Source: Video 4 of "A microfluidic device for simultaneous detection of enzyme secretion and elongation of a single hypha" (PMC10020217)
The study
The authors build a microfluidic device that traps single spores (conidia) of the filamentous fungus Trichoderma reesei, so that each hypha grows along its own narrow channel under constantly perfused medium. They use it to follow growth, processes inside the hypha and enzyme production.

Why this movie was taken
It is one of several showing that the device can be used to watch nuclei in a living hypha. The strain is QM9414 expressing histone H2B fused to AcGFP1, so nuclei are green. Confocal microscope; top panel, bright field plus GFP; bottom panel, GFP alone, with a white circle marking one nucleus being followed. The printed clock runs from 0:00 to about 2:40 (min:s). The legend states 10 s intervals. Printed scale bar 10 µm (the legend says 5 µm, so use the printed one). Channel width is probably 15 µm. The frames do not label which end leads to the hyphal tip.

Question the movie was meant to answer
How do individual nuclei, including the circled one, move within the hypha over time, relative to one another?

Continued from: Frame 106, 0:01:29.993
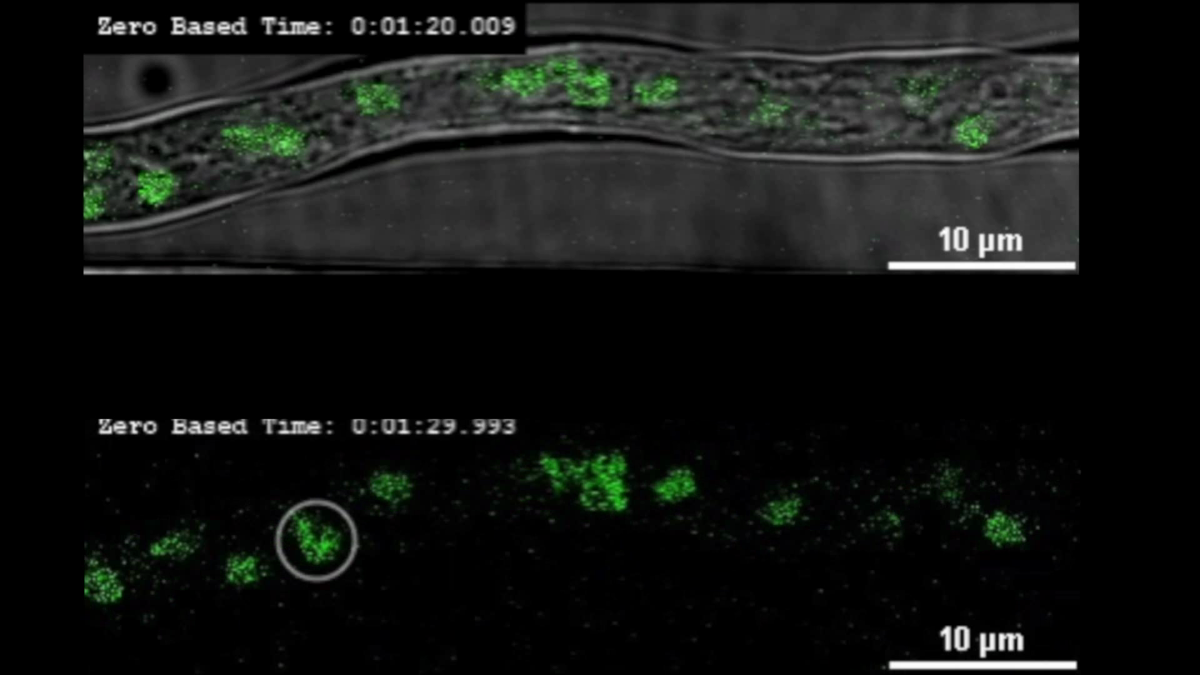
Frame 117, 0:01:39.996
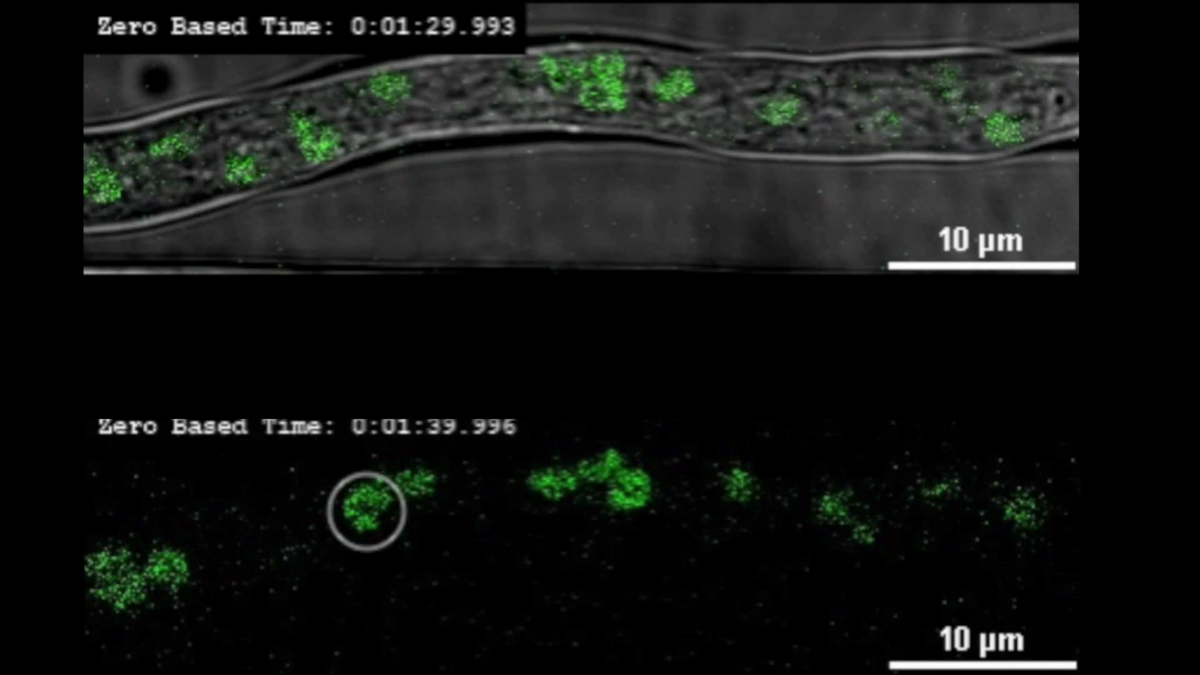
The circled nucleus now moves with the stream for a second interval, which supports a lasting switch of direction over a brief elastic recoil. Its centre advanced about 3 µm (0.3 µm/s), and it lost its backward tail to become a rounded body about 2.5-3 µm across, as expected if the rearward pull or tether let go. It gained on the nucleus ahead, which advanced only about 1.5 µm, so they now touch in outline. Faster flow mid-tube or a motor now pulling forward could explain that lead.

The combined panel, now at 1:30, shows that this nucleus had already started forward while beside the inner wall, where it earlier ran backward. Position across the tube therefore did not set its direction, which favours switching of motors or tethers.

Clear nuclei ahead advanced about 1.5-3.5 µm, while the rear of the cluster hardly moved, if matched correctly. The nucleus just behind either faded out of focus or slid back about 4 µm; a faint signal slightly forward of its old place favours fading.

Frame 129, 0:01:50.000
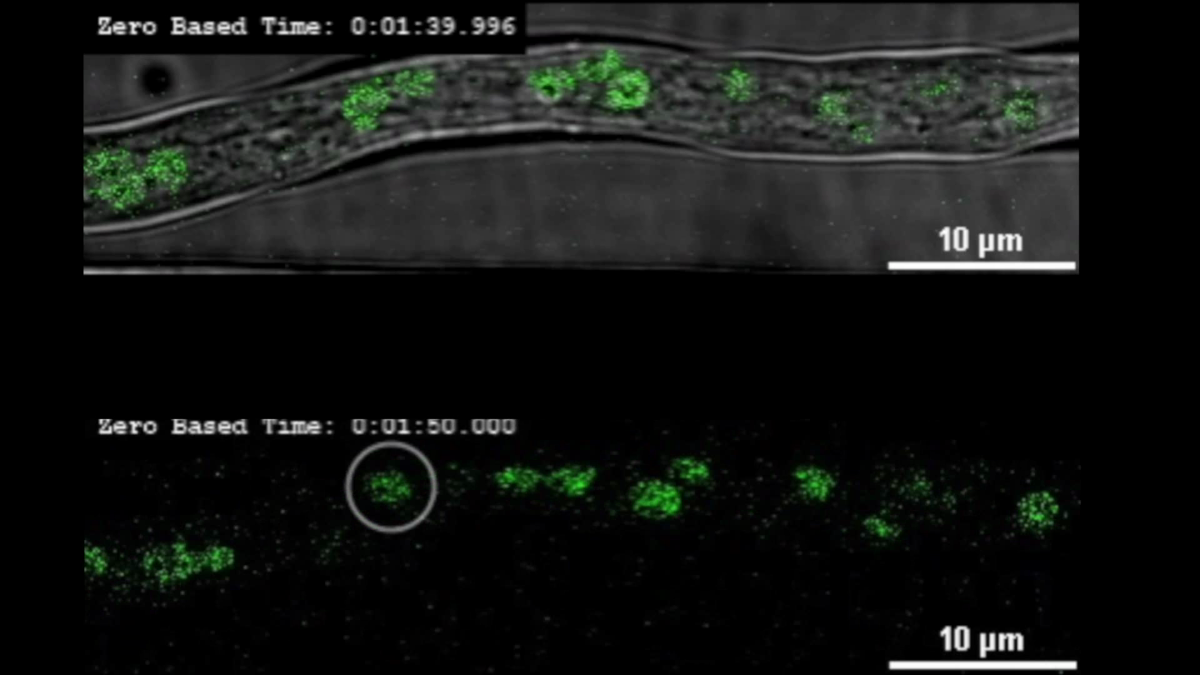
The stream still carries nuclei forward, but the circled one may no longer be the same nucleus. If it is, it advanced about 1.7 µm (0.17 µm/s) or slightly less, more slowly than the two rear nuclei, which kept their spacing and advanced about 2.8 µm (0.28 µm/s). Shared motion of that kind suits bulk flow, and another nucleus is entering after them. The combined panel, now at 1:40, shows that the circled nucleus had left the inner wall for the outer half of the tube, so it crossed the hypha while advancing.

Its H2B signal has abruptly fallen to less than half and now equals what its former neighbour showed 10 s ago, at nearly the same depth across the tube. So either the circled nucleus moved largely out of focus, or the mark is on that neighbour, which slipped back about 1.3 µm. Behind it, a faint signal has stepped forward about 2 µm, which supports the idea that the nucleus lost just behind the circle sank out of focus and rode on with the stream.

Ahead, the cluster has spread into separate bodies, confirming overlap. Its leading nucleus, with a dark centre at 1:40 (probably the nucleolus), advanced about 1.5 µm. The trailing ones either advanced unevenly or slid back nearly 2 µm; matching cannot decide.

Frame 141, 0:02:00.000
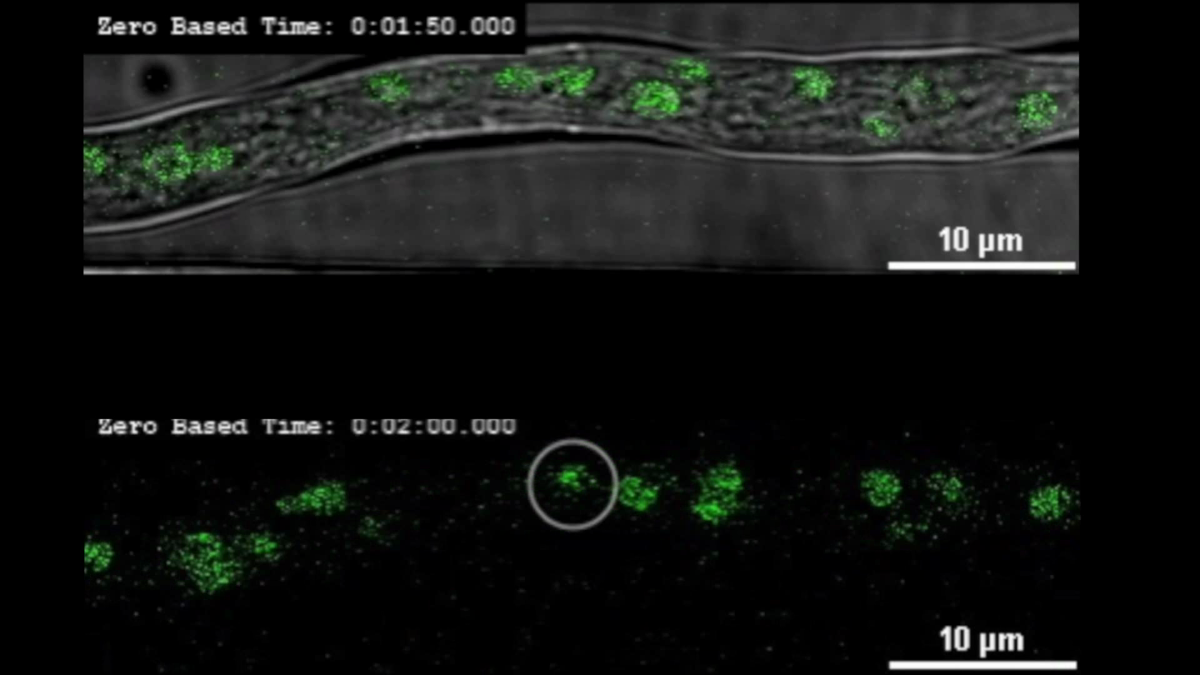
The stream carries most nuclei forward, but the circled nucleus can no longer be followed with confidence. If the mark is right, it advanced about 9.7 µm (about 1 µm/s), far beyond its earlier speeds, and passed at least one neighbour. That would demand strong motor pulling, because clear nuclei ahead moved only about 3-3.5 µm and the rear ones about 2 µm.

A simpler reading is that the mark has passed to the next nucleus ahead: matching in order then gives that nucleus an ordinary step of about 3 µm and accounts for those farther on. The nucleus marked before could then be the elongated body that appeared about 4 µm behind its last position, on the same side of the hypha. Its tapered rear end would fit a renewed backward pull by a microtubule motor, at about 0.4 µm/s. However, this body could equally be another nucleus rising into focus, so neither the fast run nor the new reversal is secure.

The combined panel, now at 1:50, shows that the facing wall points have grown brighter, as an early septum would if wall were being laid down there. A round dark organelle about 1 µm behind them, perhaps a vacuole or lipid body, kept its place from 1:40 while nuclei shifted around it, so it is probably tethered and not carried by the flow.

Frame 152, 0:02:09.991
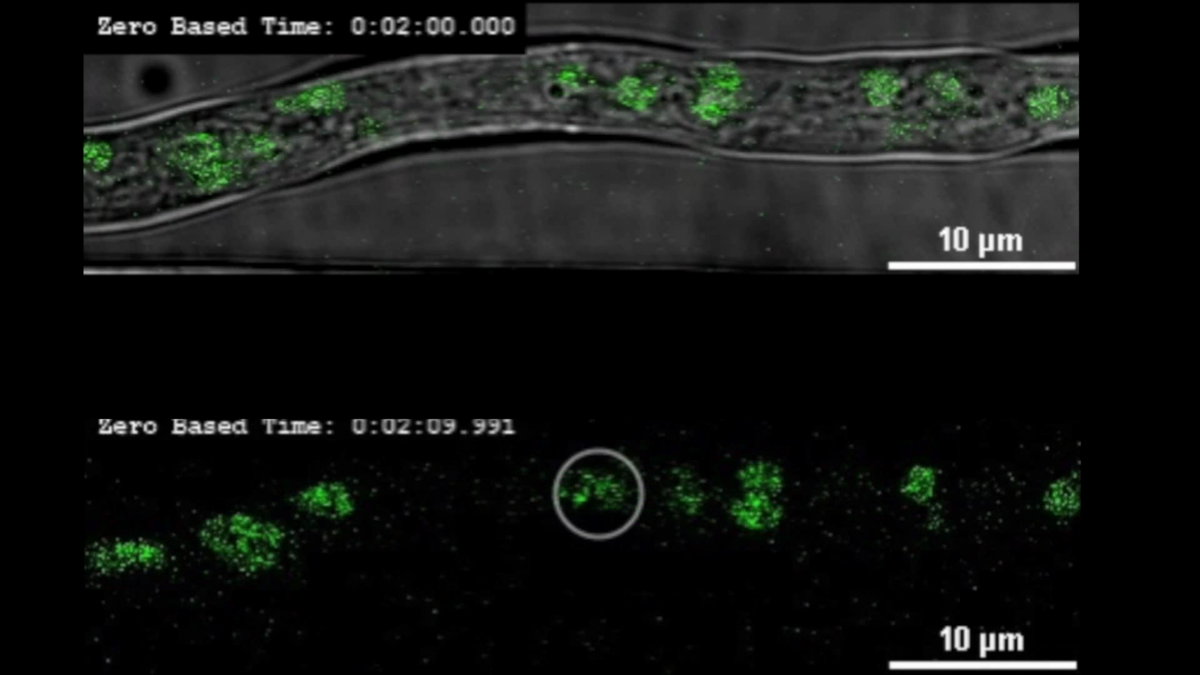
The nuclei are again carried mostly as a group, and the marked one behaves like an ordinary passenger, trailing slightly. It advanced about 1.4 µm (0.14 µm/s) toward mid-tube, while the three clearest signals ahead moved about 2-2.5 µm, so gaps widened. This modest step makes last interval's apparent 1 µm/s run look more like a switch of mark than a true sprint. Its signal is broader and patchier, probably from movement in depth or rotation.

Two nuclei lying abreast across the hypha advanced together about 2 µm and separated more clearly in outline, as shared flow would carry them.

The elongated nucleus suspected to be the original one did not keep moving backward. Its body crept forward about 0.5 µm while its rear tail drew in about 1 µm, so any rearward pull has probably weakened, much as in the shortening at 1:30. Nuclei behind it advanced nearly 2 µm and closed up, which suggests some residual hold or slow local flow. Its identity remains unproven.

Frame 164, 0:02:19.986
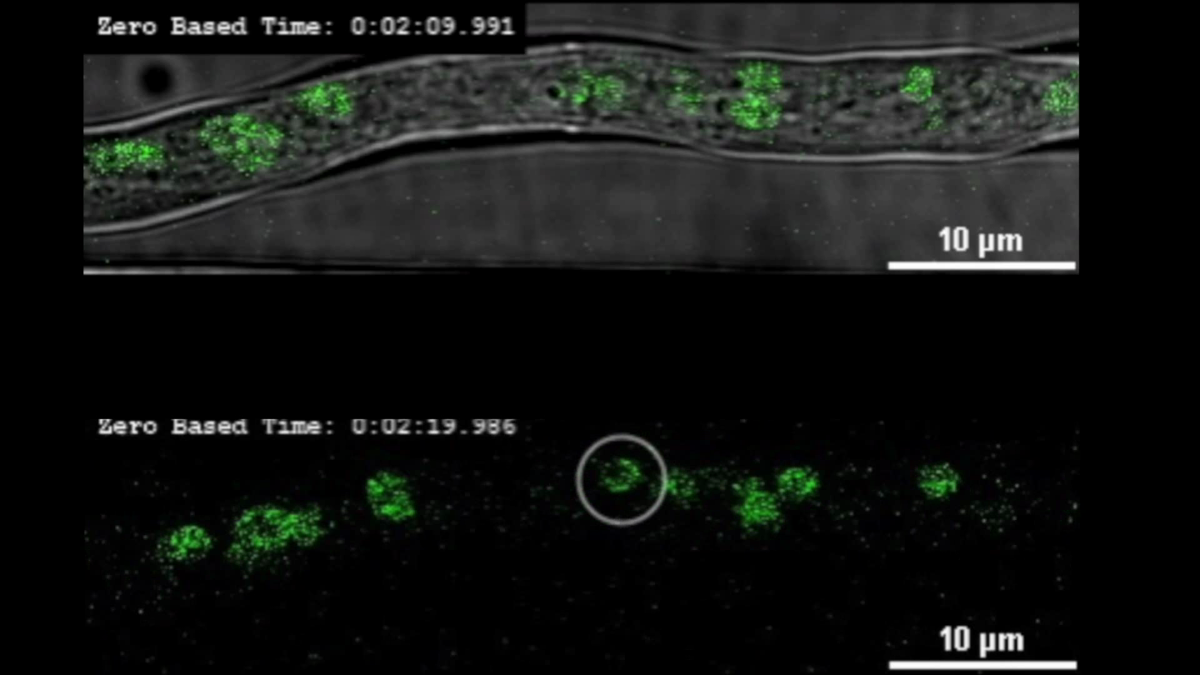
The stream still carries most nuclei forward, but a former side-by-side pair has come apart. The member nearer the inside of the bend barely moved, while its partner advanced about 1.9 µm (0.19 µm/s). Their joint advance in the last interval therefore showed no lasting link. A tether or opposing motor may be holding the slower one, although uneven local flow or exchange with a nucleus rising into focus could look alike.

The elongated nucleus suspected to be the original one has probably escaped its residual hold. It advanced about 3.5 µm (0.35 µm/s), the fastest clear step, and lost its tail to lie broadside to the flow, as expected if rearward pull had ceased. The large signal behind it grew a forward lobe, most simply two overlapping nuclei starting to separate.

The marked nucleus's centre advanced about 1.3 µm, but its leading edge only about 0.7 µm, because its signal became compact; part of it may have left focus. It closed on the faint nucleus ahead, which hardly moved.

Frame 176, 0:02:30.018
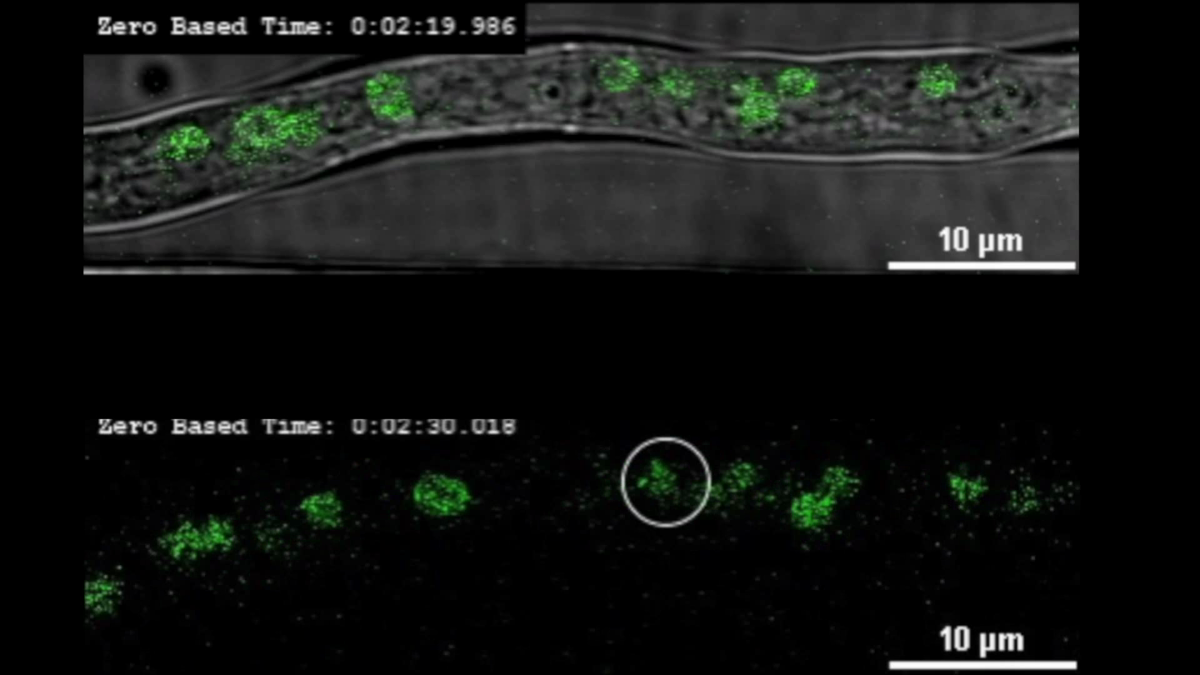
The stream speeds up for nuclei that had been lagging, so the holds on them look temporary. The laggard of the former side-by-side pair, almost still last time, advanced about 2.9 µm (0.29 µm/s), slightly more than its partner's 2.3 µm, and is catching up with it. The faint nucleus ahead of the mark also restarted, moving about 3 µm. Such stop-and-go motion fits tethers or opposing motors that engage and let go, although brief changes in local flow could do the same.

The marked nucleus advanced about 1.9 µm and fell behind that neighbour, with its signal dimmer and patchy, probably partly out of focus. The suspected original nucleus kept moving at about 0.29 µm/s and turned from broadside to lengthwise without regaining a tail, so it shows no sign of renewed rearward pull.

Behind it, the large signal resolved into a compact leading body and a faint trailing one, supporting two overlapping nuclei. The signal behind these grew a second lobe, probably another overlap, while one more nucleus entered from the rear.

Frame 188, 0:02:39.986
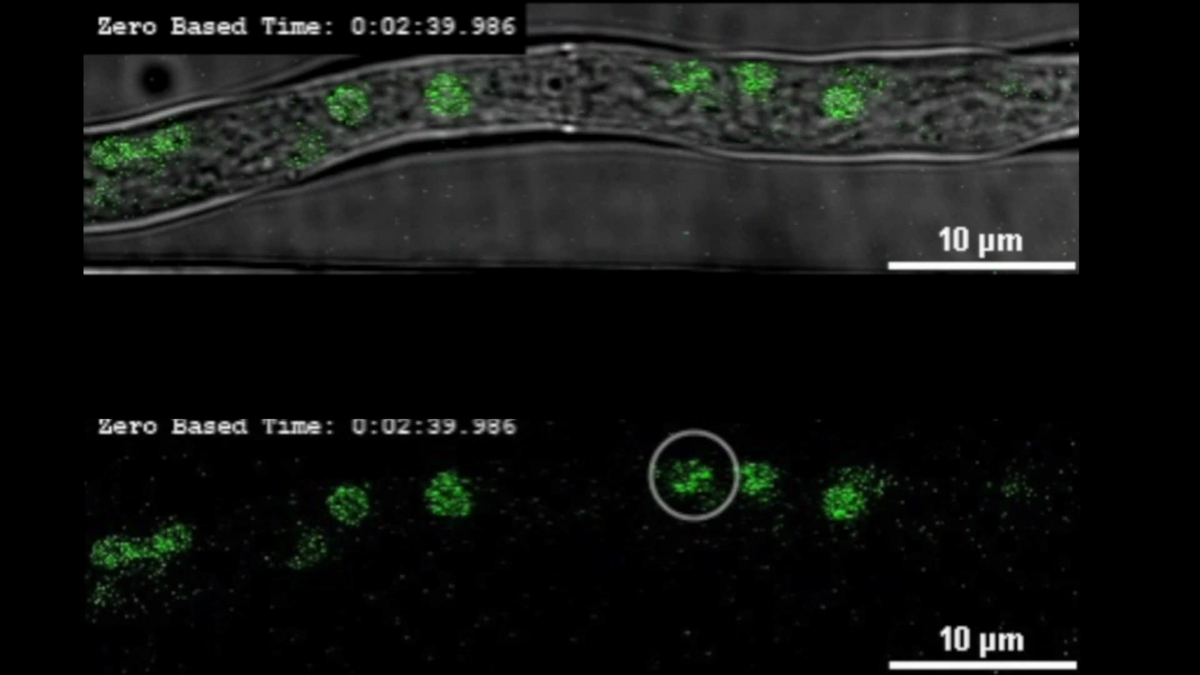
The hypha is probably building a septum between the halted nucleus and the marked one. The facing bright points on its walls are now the strongest yet, and a faint, patchy line crosses the tube between them. Their growth at a nearly fixed site over more than a minute, while the wall on either side kept its brightness, points to deposition and not to a change of focus. The dark organelle just behind has stayed within about 0.3 µm since 1:50, so it is held there. In *Neurospora*, a septum takes about 5.5 min from first membrane ingrowth to completion (PMC4011870), so this one is probably still open.

The stream remains uneven. The suspected original nucleus, some 6 µm behind that site, nearly stopped (about 0.3 µm, after 0.29 µm/s last time) and rounded up, while the nucleus behind it advanced about 1.4 µm and closed up. A tether, opposing motors or flow slowed by the narrowing could hold it. The marked nucleus advanced about 1.8 µm and gained on the next one (about 0.9 µm), and both brightened, probably returning to focus. The former side-by-side pair moved together, about 1.7 µm.

At the rear, the two-lobed signal may have slid back about 3 µm, its lobes spreading into a dumbbell, which would mean another motor-driven reversal. Newly entered nuclei replacing ones that left focus could look the same, and lobe spacing alone cannot show division.

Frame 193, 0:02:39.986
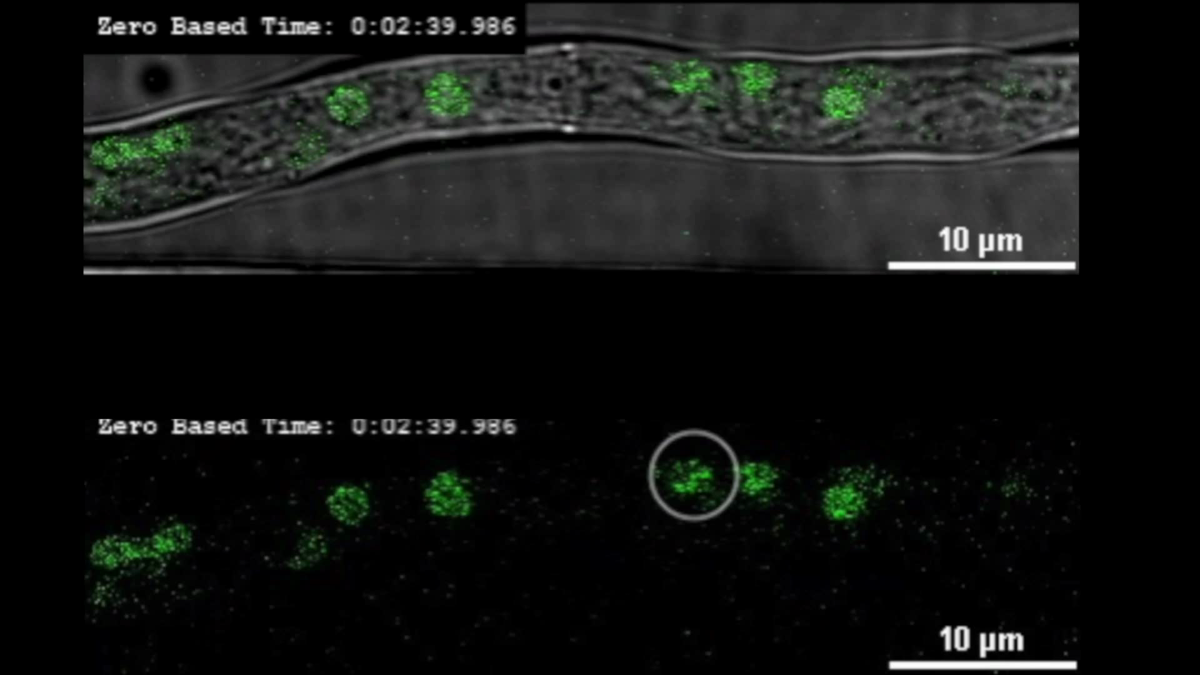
The nuclei have not moved because this is the same time point: the clock still reads 2:39.986, and nuclei, cytoplasm and wall are all unchanged. The repeat therefore says nothing about whether the halted nucleus stays held, or whether the two-lobed signal at the rear really slid back or is two newly entered nuclei.

Taken as a whole, the movie shows most nuclei travelling one way at roughly 0.1-0.3 µm/s, as bulk cytoplasmic flow would carry them, but with changing spacing, pauses and overtaking. The strongest evidence that single nuclei can break from that flow is at 1:10-1:20, when the circled nucleus moved back as the neighbour touching it moved forward. Motors on microtubules, probably dynein or kinesins, are the likeliest cause, but neither they nor microtubules are labelled here. The circled track is not secure from end to end: the mark may have passed to another nucleus at 0:50, at 1:50 and most probably at 2:00. Meanwhile facing points on the walls grew brighter until a faint line crossed the tube, so a septum was probably forming as nuclei streamed through the site.

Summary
The *T. reesei* hypha works as a shared tube in which many nuclei, marked by H2B-AcGFP1, travel through common cytoplasm. From 0:00 to 2:40 most nuclei advanced one way at roughly 0.1-0.3 µm/s, while the wall stayed still. Bulk cytoplasmic flow probably carried them toward the tip, although the tip was not in view and the flow itself could not be followed. In this species, tipward streaming is confined to the first three cells of a hypha (PMC12069525), so this segment may be one of them. The advance was uneven: nuclei bunched, overlapped, paused, separated and overtook one another.

The circled signal moved backward from about 0:20 to 1:20, ending some 16 µm behind its start, but about 5-6 µm of that came in one jump at 0:50 that may be a change of nucleus. It was repeatedly drawn into a strand, then shortened and went with the stream from 1:30. Motors on microtubules, probably dynein or kinesins, could pull nuclei against flow, but neither was labelled here.

During the same minutes a septum was probably forming: facing points on the walls brightened steadily, and by 2:40 a faint line joined them, with no clear nucleus within about 5 µm.

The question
The movie answers this partly. It clearly shows that nuclei share a net direction but do not keep fixed spacing or order. The best evidence for independent movement is 1:10-1:20, when the circled nucleus moved back about 2.6 µm while the neighbour touching it advanced about 2.7 µm. The slower backward steps from 0:20 to 0:40 and the turn forward at 1:30 agree with this. The movie's legend also calls the circled nucleus retrograde.

The full path is less secure, because nuclei overlap, move in depth and look alike at 10 s sampling. The mark could have switched nuclei at 0:50, when the strand lay where two stalled nuclei had been; at 1:50, when its signal halved; and most probably at 2:00. Nothing here identifies the driving force.

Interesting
1. A septum probably began to form in the path of the nuclei. The wall points became distinct by about 1:10 and kept strengthening at a nearly fixed site while the neighbouring wall did not change, and nuclei passed through meanwhile. From 1:50 a round dark organelle beside the site stayed put, so not everything was carried along. In *Neurospora*, completion takes about 5.5 min from membrane ingrowth (PMC4011870), so closure would come after the movie ends. Confidence is moderate to high that a septum was forming, but low that it slowed the nucleus that halted 6 µm behind it. Labelled actin or myosin rings, a chitin stain and longer imaging would test this.

2. Nuclear shape seemed to follow direction: the circled nucleus often narrowed at its leading end while running backward, then rounded when moving forward. In *Phytophthora*, an oomycete and not a fungus, nuclei moving against flow also stretch, with a centrosome protein at the leading end, and depolymerising microtubules reduces this (PMC6775453). Confidence is low to moderate here, because overlap can mimic stretch. Photoconverting single nuclei, labelling microtubules and spindle pole bodies, and depolymerising microtubules or inhibiting dynein would test it.

3. The two-lobed signal at the rear became a dumbbell at 2:40. It could be two nuclei in contact, a second reversal or, less likely, division. Confidence is low. Faster three-dimensional imaging with spindle and envelope markers would distinguish these.

